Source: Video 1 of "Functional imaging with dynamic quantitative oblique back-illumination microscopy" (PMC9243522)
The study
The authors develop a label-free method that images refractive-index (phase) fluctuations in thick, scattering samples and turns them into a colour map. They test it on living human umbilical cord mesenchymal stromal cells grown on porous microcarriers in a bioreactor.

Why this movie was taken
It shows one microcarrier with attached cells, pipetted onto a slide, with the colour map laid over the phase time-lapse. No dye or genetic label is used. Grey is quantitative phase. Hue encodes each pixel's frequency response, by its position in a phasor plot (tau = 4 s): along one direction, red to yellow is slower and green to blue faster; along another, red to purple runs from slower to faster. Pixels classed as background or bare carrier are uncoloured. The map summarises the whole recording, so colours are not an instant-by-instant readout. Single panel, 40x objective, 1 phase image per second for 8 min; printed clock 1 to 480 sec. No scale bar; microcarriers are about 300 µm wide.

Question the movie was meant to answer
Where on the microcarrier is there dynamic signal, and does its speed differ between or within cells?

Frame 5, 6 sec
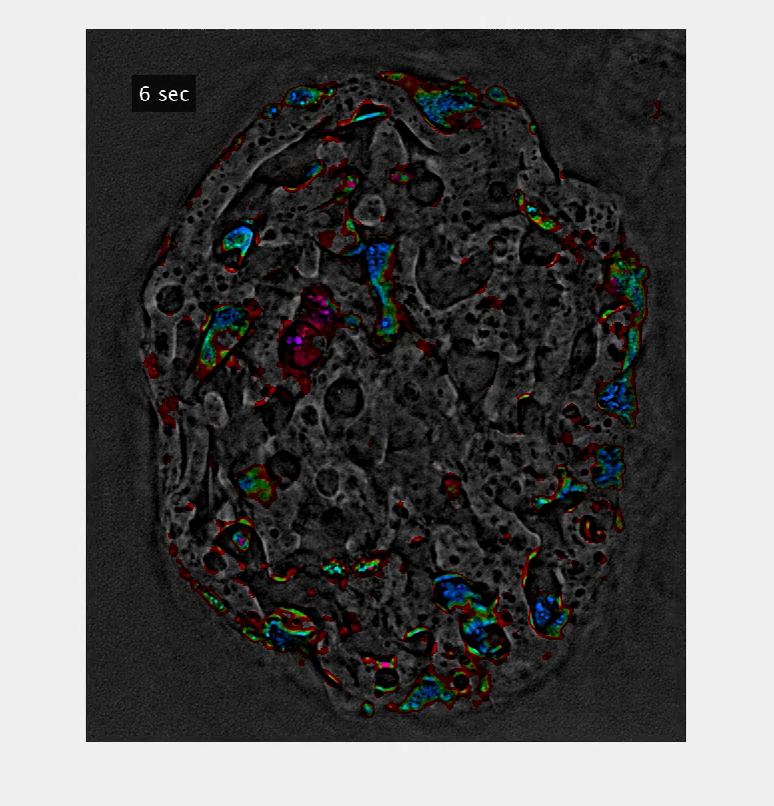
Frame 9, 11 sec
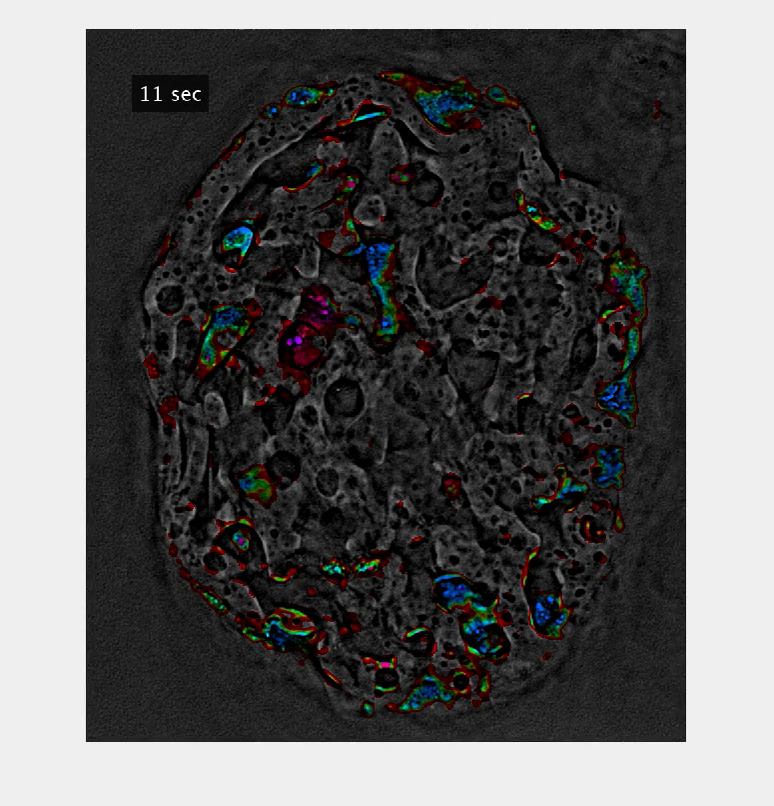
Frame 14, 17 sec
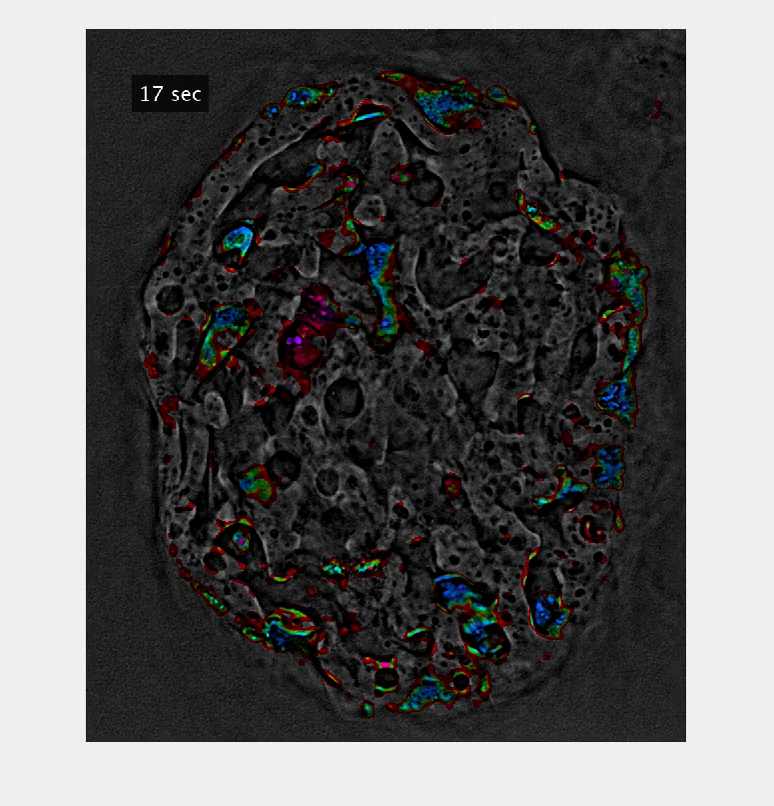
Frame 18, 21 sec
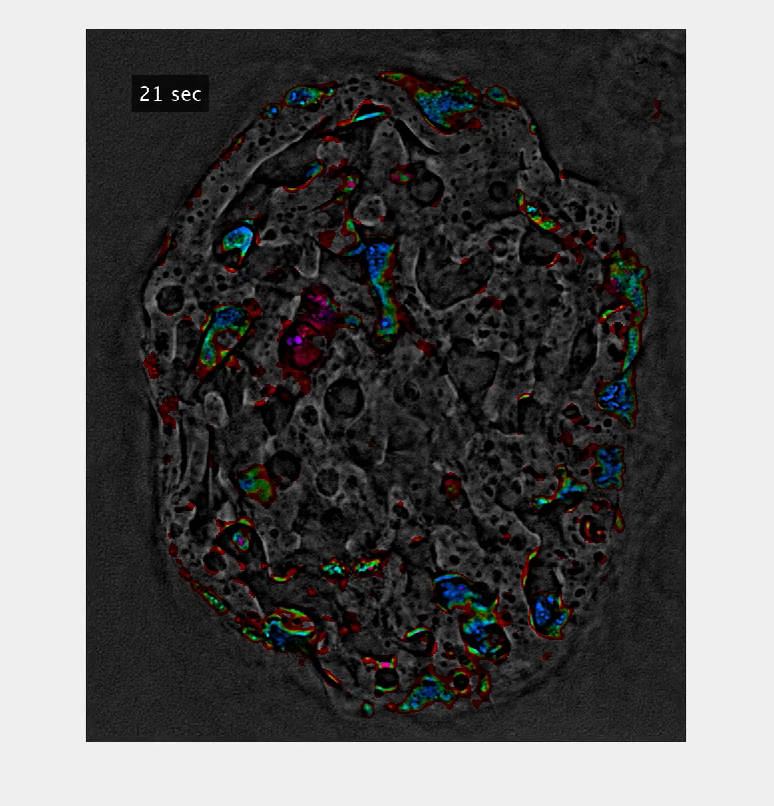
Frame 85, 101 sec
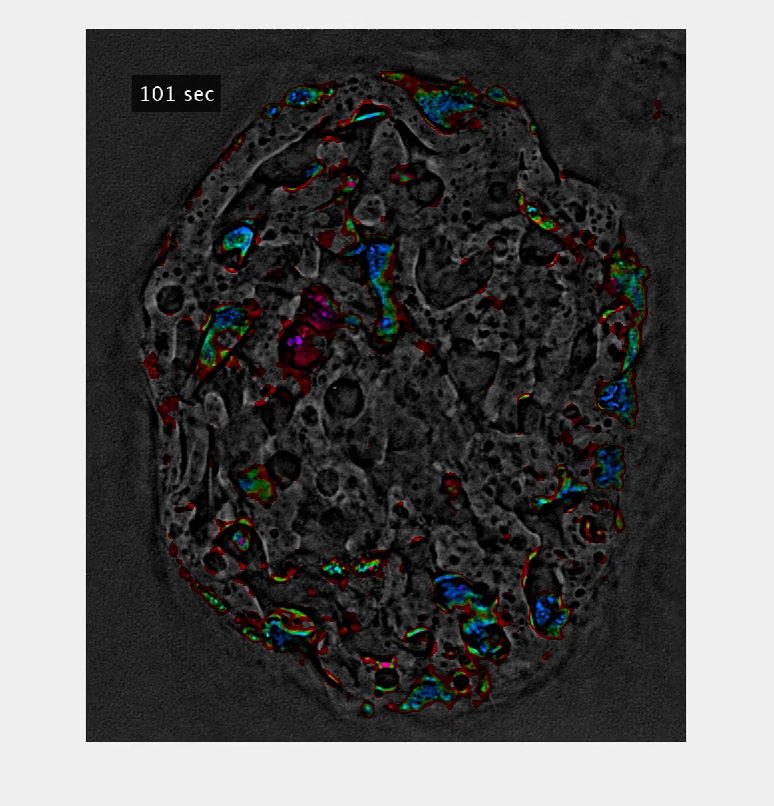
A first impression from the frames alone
Two dense spots rock as a pair at fixed spacing for eight minutes. Seen: the two spots stay distinct and side by side throughout while the line joining them tilts back and forth. Notes measure about 5 µm spacing (assuming a 300 µm carrier) and a total swing near 50 degrees, levelling off by about 20 s. Inference: independent granules would change spacing, so they are probably linked, held in one compartment, or trapped in a gel. The pair would then act as a natural rotational probe of local stiffness. Thermal motion alone could drive it.

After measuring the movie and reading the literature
Two cell granules swing together like a dumbbell
In one unlabelled stromal cell, one pair of bright granules about 2.7 micrometres apart kept nearly the same spacing for almost all of eight minutes while the line joining them swung by about 50 degrees, so they probably do not move independently, although what holds them together is unknown.

This is one pair of granules in one cell, and no test of cause was possible: there is no ATP depletion, dye or depth imaging. The second movie shows the same cell and did not confirm a rigid pair.

In a cell lodged in a pore of the carrier, two dense granules lie side by side at the edge of the smooth lower lobe and tilt back and forth. Their spacing averages 8.67 px with 4% variation while the angle covers 52 degrees, and angular displacement stops growing after about 14-20 s. The published scale bar makes the carrier about 150 um wide, so the spacing is about 2.7 um, half the first reader's value.

Constant spacing could be trivial, since both granules move mostly across the line joining them. Pairing one track with time-shifted copies of the other keeps each granule's own motion and removes any link; every shifted pair varied more in spacing. This held in 6 of 7 windows and failed in one, frames 121-180, where a third small granule appears and spacing collapses briefly. Among 29 other nearby pairs, none shared axial steps to a similar degree, though most hardly move. Simulated pairs, colour channels and drift checks pass.

Is it a rod? Projected length shrinks with tilt by about the rod amount, but one granule's own curved path nearly gives the same curve, so this is not decisive. A stricter term, the product of both granules' transverse positions, has the rod value once frames 121-136 are left out, and lies inside chance when they are kept; other terms fit a rod poorly. So the granules very probably do not move independently, and a direct link is likely but not proven. Shared motion in one compartment remains possible.

The plateau could come from a gel, a wall, a pivot or a tight compartment, so the pair is not yet a stiffness probe. Thermal motion suffices by arithmetic; motors are not excluded.

At 8 Hz the brighter granule is at the same place with its partner on the opposite side. They co-move, but spacing is steadier than chance in only 3 of 5 windows and the rod tests fail.

The paper does not report the pair; it suggests a more metabolically active cell. Here the strongest fluctuation is partly the edges of two moving granules. The nearest opened work uses engineered two-particle sensors; docked lipid-droplet pairs are also known. What is left is one modest natural case.

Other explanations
1) Independent granules with similar preferred direction. Against: shifted tracks keep that preference and still give SD 0.51-0.65 against 0.36; synthetic independent pairs stay independent. For: the simple dx-dy curve lies at the edge of the independent range. 0.05.
2) Shared compartment motion along x plus a curved wall for A, no direct link. For: axial r 0.55-0.66; A's own path is curved as if around B; single squared terms fit a rod poorly; the 8 Hz pair co-moves without rod geometry. Against: the cross-term matches a rod outside frames 121-136, and nearby spots do not share the motion. 0.25.
3) Stage drift, focus, overlay or compression artefact. Against: drift below 0.1 px, static synthetic SD 0.075 px, channels agree, colour map fixed. 0.03.
4) Two focal images of one object. Against: different brightness and width, uncorrelated transverse steps. No z data. 0.05.
5) Gel trap reporting stiffness. The plateau is real, but a pivot, wall or tight compartment gives the same. Cannot tell.
6) Debris in pore fluid rather than inside the cell: A lies in the dark crescent, where a third particle also appears. 0.25; overlaps with coupling, so not part of the sum.

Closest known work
Nearest opened: PMC9512794 (passages only): 'snowman' two-particle RotSensors in macrophage phagosomes, angle read from pair orientation and projected distance. Same read-out; that probe is engineered and fluorescent. Left as new: one natural, unlabelled pair in a stromal cell.
PMC4755750 (opened, passages only): CIDEA-docked lipid-droplet pairs in contact for up to hours; identity known, no rocking analysis in the passages read.
PMC9243522 (opened): source; pixel-wise phasor only.
Abstract only, not opened: PMC5638882 (rod cargo rotation in cells), PMC11304332 (angular displacement of endosomes), PMC4728338 (magnetic wires in cytoplasm), PMC7614090 (rotational versus translational passive rheology, MCF-7), PMC2850365 (magnetic endosome microrheology).
None of what I read describes an unlabelled natural pair rocking in a stromal cell; the search was limited to ten queries.

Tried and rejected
Independence by circular shift: rejected overall and in 6 of 7 windows, not in frames 121-180. Fit crosstalk by synthetic pairs: rejected. Channel bias: rejected. Drift: rejected. The simple dx-dy curve as proof of a rod: withdrawn, since A's own curved path nearly reproduces it. Curved path plus shared advection: disfavoured by the cross-term outside frames 121-136, not with all frames. Repetition as a rod at 8 Hz: failed; that fit is crowded (rms about 27 grey levels). 5 um spacing: rejected from the Fig. 4a bar. Of 29 control pairs, overlapping windows gave a false negative axial r (-0.70), not a positive one.

